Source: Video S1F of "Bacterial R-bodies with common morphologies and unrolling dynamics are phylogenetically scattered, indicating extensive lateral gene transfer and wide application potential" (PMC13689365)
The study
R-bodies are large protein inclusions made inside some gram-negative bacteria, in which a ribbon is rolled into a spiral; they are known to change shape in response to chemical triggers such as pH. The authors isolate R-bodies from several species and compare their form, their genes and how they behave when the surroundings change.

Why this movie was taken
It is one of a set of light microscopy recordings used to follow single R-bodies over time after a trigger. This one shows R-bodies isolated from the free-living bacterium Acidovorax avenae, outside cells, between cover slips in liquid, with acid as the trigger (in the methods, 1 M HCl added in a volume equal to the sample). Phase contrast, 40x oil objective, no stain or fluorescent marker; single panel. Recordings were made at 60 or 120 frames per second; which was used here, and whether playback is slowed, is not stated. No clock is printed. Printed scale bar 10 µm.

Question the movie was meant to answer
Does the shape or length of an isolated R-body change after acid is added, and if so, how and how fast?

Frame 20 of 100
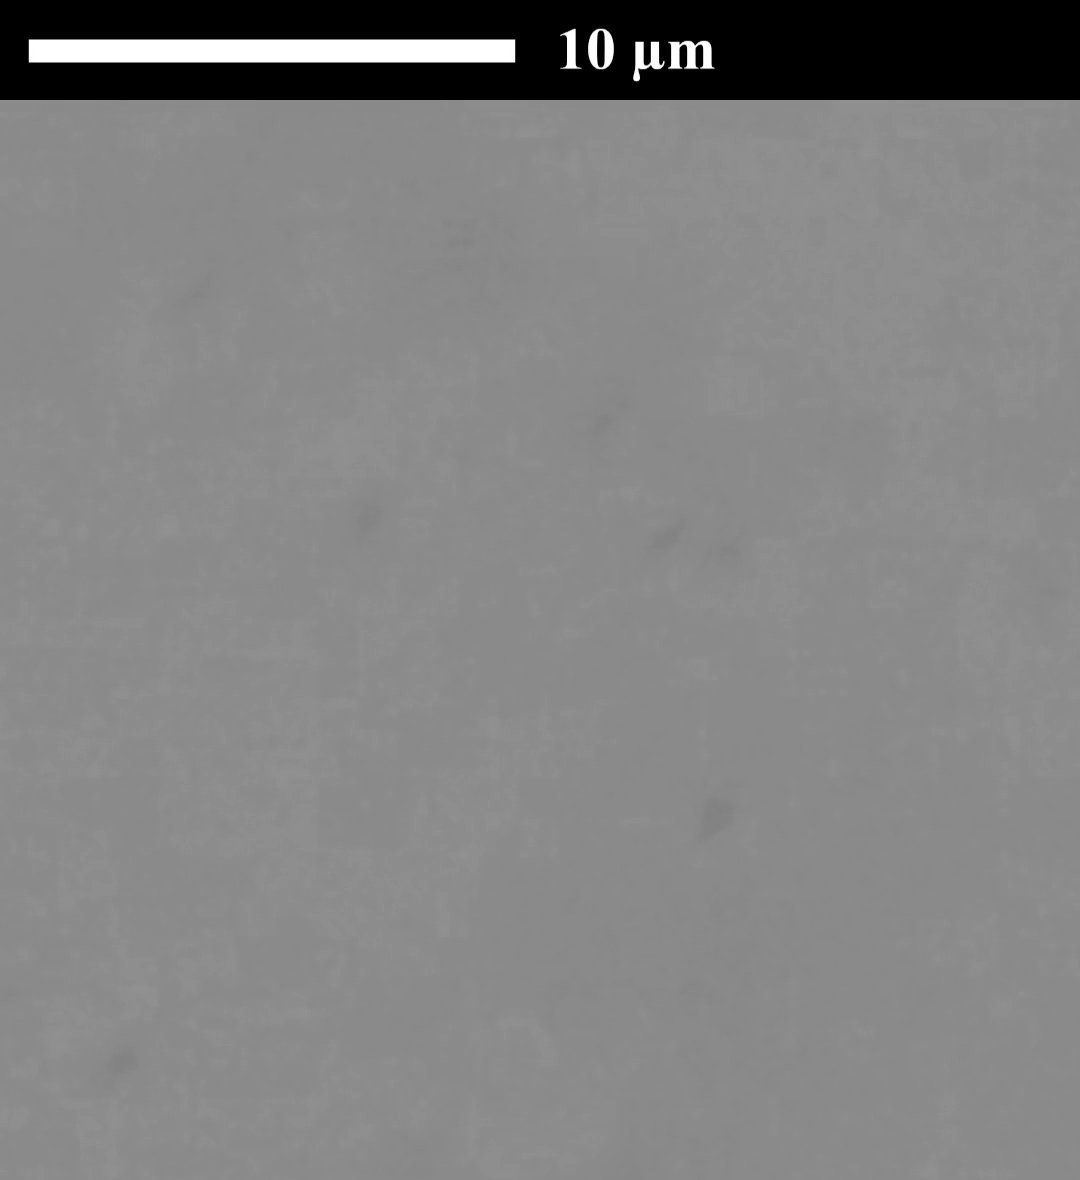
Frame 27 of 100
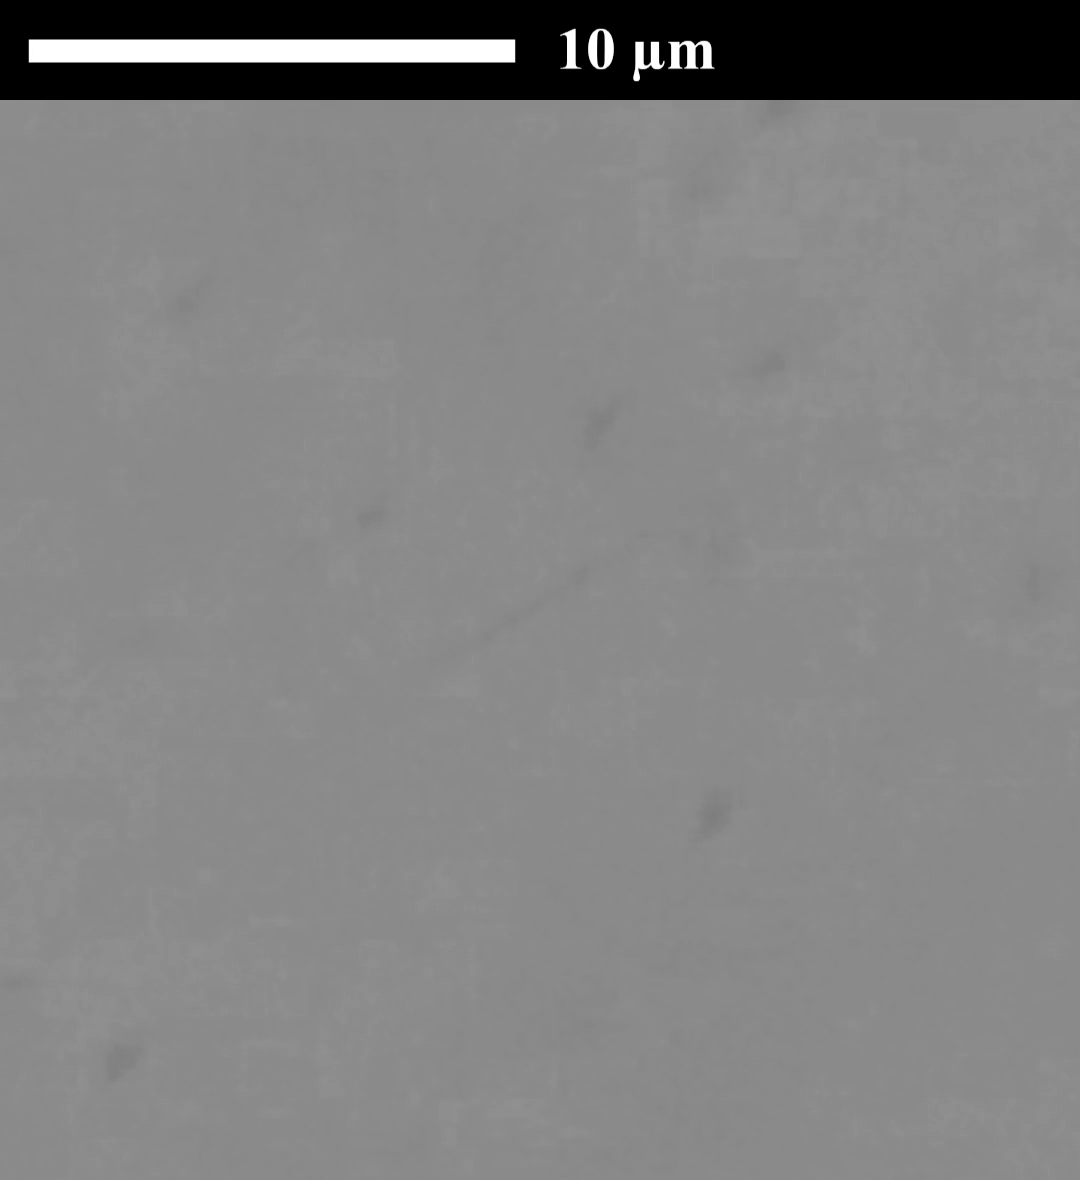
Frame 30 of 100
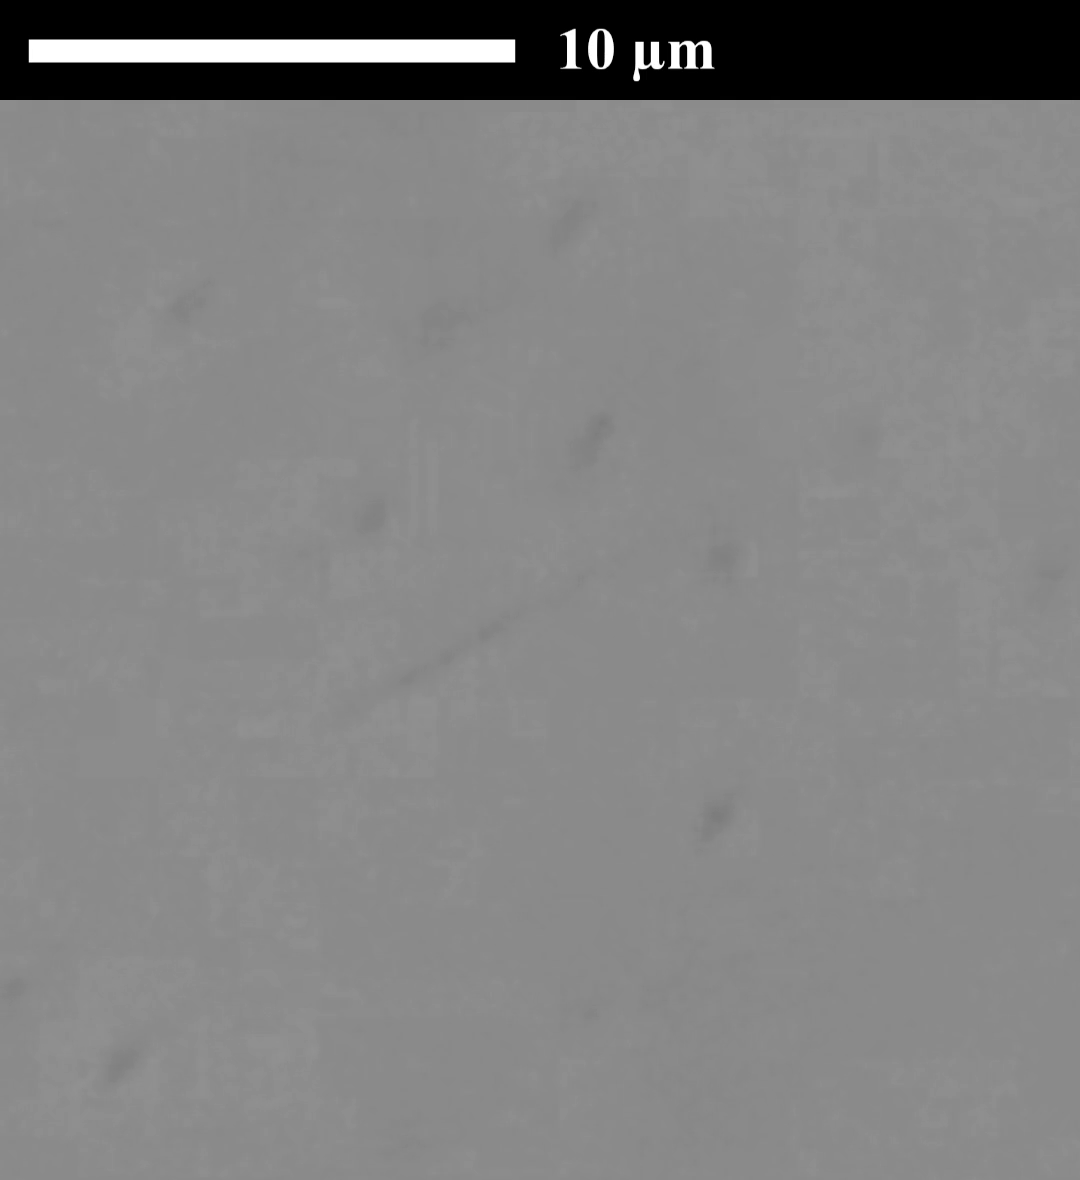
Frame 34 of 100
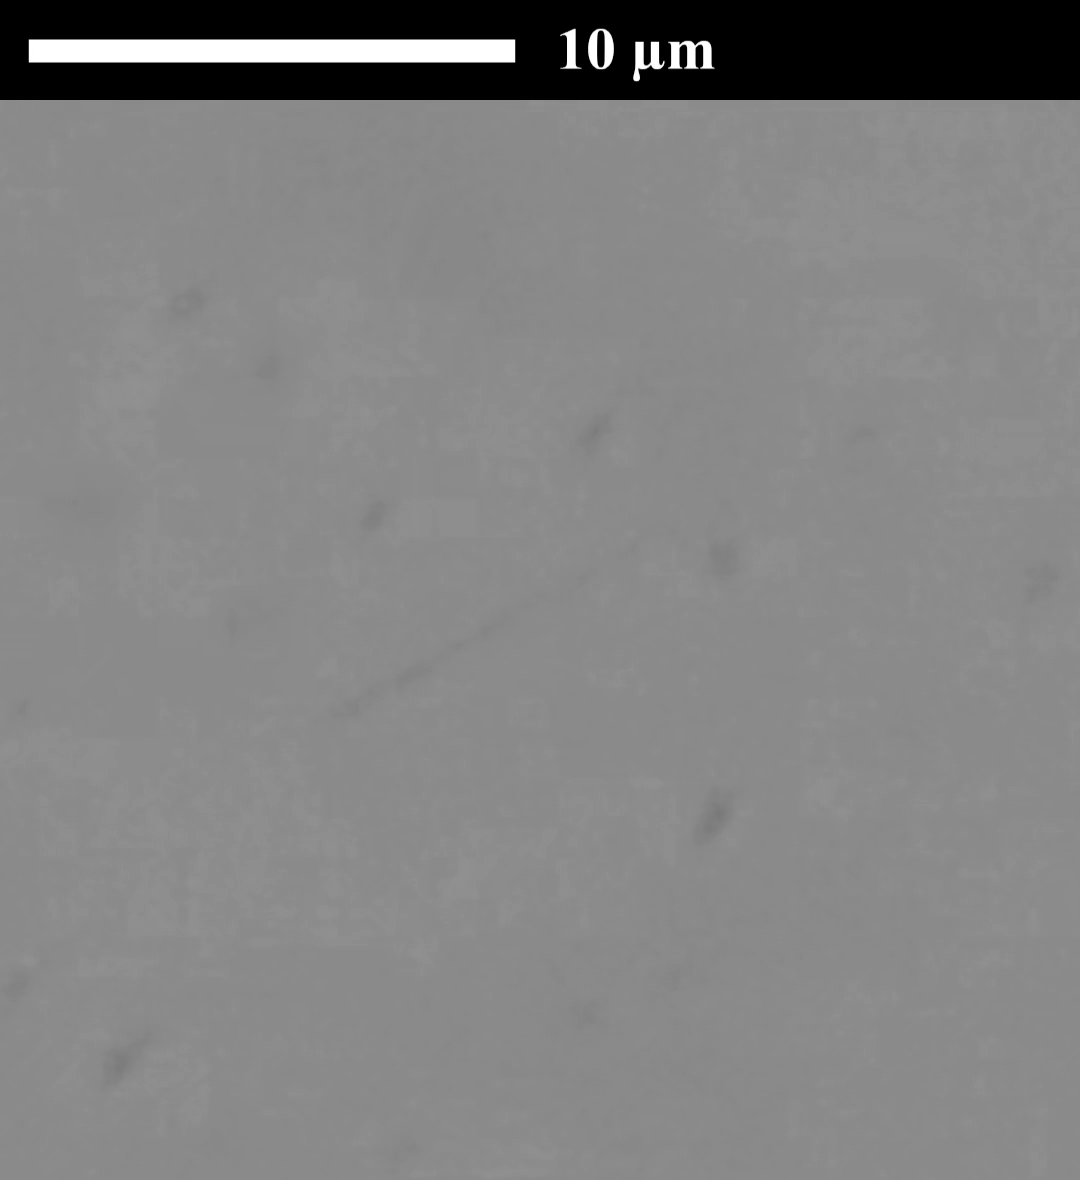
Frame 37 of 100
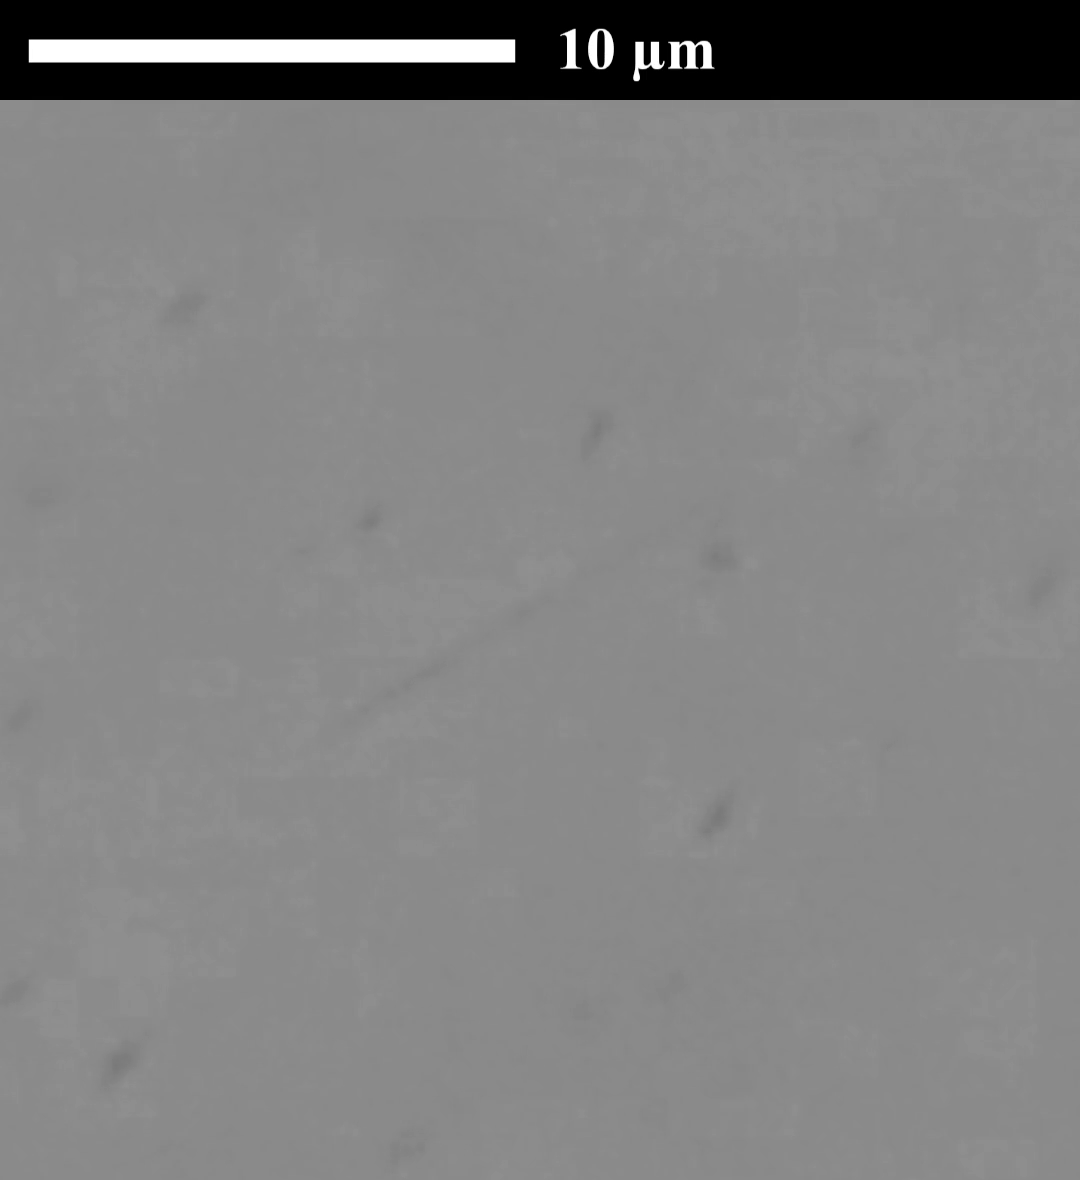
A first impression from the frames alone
A compact R-body candidate is replaced by a thin strand about 8 µm long within six to eight frames. Seen: the left body is compact at frame 20 and fades from about frame 23. A straight strand grows from its site, with its tip about 3 µm away at frame 24, 5 µm at 25, 6–6.5 µm at 26 and 8 µm by 28–30. The upstream end stays within about 1 µm of the site, and neighbours keep their contrast while this body fades. The strand then holds its reach to frame 100 without recoil. Known: Caedibacter R-bodies switch from roll to tube at low pH without ATP. Inference: this is an isolated A. avenae R-body opening into a stable extended form. It would show that an R-body from a free-living bacterium can make a fast roll-to-strand change outside the cell. Acid arrival is not visible and there is no control without acid.

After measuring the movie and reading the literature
Acid-triggered R-body shoots out into a thread
In one recorded event, a tiny rolled-up protein body isolated from the bacterium Acidovorax avenae disappears as a dot and becomes a straight thread about 8 µm long within roughly 50–70 milliseconds, which is the acid-triggered unrolling that the paper itself reports and times.

R-bodies are ribbons of protein rolled like a watch spring. The first reader saw a small dark body in an A. avenae preparation turn into a thin strand and inferred acid-driven opening outside the cell. This is one event in one movie. What the movie cannot supply comes first: there is no neutral-liquid control, no sign of when acid arrived and no second A. avenae movie.

What is seen holds up. The left body of the central pair is steady up to frame 21, weakens in frames 22–23 and is almost gone at 24. Its neighbours become darker over the same period, so loss of focus is not the cause. A straight strand grows from the body's site. Its front lies about 1 µm away at frame 23, 1–3 µm at 24, 3–5 µm at 25, 5–6 µm at 26–27 and nearly 8 µm at 28. The two ways of measuring differ by about 1 µm at frame 24, and single-frame lengths scatter. The strand persists to the end without recoil, though it turns by about 4–5° and its tip reading shifts by about 0.5 µm.

All five of the paper's other movies show compact bodies giving way to strands, three after acid and two after alkali. In Ps. chlororaphis the change takes about two frames. This makes a filament drifting in a poor explanation.

The cause rests on the source paper. Its legend describes this clip as acid-induced unrolling of an A. avenae R-body, recorded at 120 frames per second and slowed four times. On that clock, if every captured frame was kept, extension took about 42–67 ms. The text reports a fast burst completed at about 100 ms, from at least nine events, and an unrolling point of pH 6.0, tested in buffered solutions. Fig. 3, which by its caption shows this experiment, is not supplied and I have not seen it. R-bodies in A. avenae were known earlier.

Two residues remain. The strand is longer than the table's mean of 4.62 ± 2.15 µm, within spread. No remnant roll is resolved, unlike three other movies; but Ps. chlororaphis loses its remnant within a frame or so, and here the strand is as dark as the body was, so this decides nothing. The finding is real, correctly interpreted and the stated result of the paper, so its novelty is low.

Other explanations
1. Pre-formed filament drifts in and snags (about 2%). For: liquid flows in roughly the strand's direction in frames 1–12, and the strand's late upper end lies near the right body. Against: the left body vanishes in the same frames, the front advances from its site, and nothing of the kind is seen upstream. 
2. Focus change hides the body and reveals an existing strand (about 1%). For: neighbours gain contrast after frame 23, so focus or background did change. Against: the strand lengthens progressively and the body fades while neighbours darken. 
3. Compression artefact (under 1%). Against: the strand persists for over 70 frames and exceeds parallel null lines many-fold. 
4. R-body opened by flow or another effect of added liquid rather than acid (about 4%; shares the unrolling reading). The movie cannot exclude it. Against: the paper gives a pH 6.0 unrolling point from buffered solutions, and the sample is washed with water before reagent is added.

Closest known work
PMC13689365 (opened; source paper) is the nearest: same species, trigger, preparation and movie; reports and plots the event. Nothing is left as new in the main finding. This strand (about 8 µm) is about 1.6 SD above the paper's electron-microscopy mean, within spread. 
PMC3583457 (opened): reviews earlier reports of R-bodies in free-living bacteria including A. avenae (Wells and Horne 1983) and reversible acid unrolling of Caedibacter type 51; no A. avenae kinetics in the passages read. 
PMC8322103 (opened): R-bodies of free-living P. aeruginosa PA14 seen coiled (about 450 nm) and extended (about 5.5 µm) by electron microscopy; no movie of acid-driven opening in the passages read. 
PMC13430693 (not opened; search result only): phylogenetic survey of Reb proteins.

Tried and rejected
Drift, repeated frames and focus loss as causes of the fading: rejected. 
Fixed-axis kymograph beyond frame 60: its apparent tip retreat is mostly the strand turning off the axis. 
Free-angle line fits before frame 22 returned noise runs and were not used. 
Peak-darkness test for a remnant roll: usable in four other movies, but in the main movie the search box caught a neighbouring body from frame 22 on, so it says nothing there. 
Opening Fig. 3 and displaying the Word file failed. A search for engineered R-body kinetics returned only the source paper as relevant.

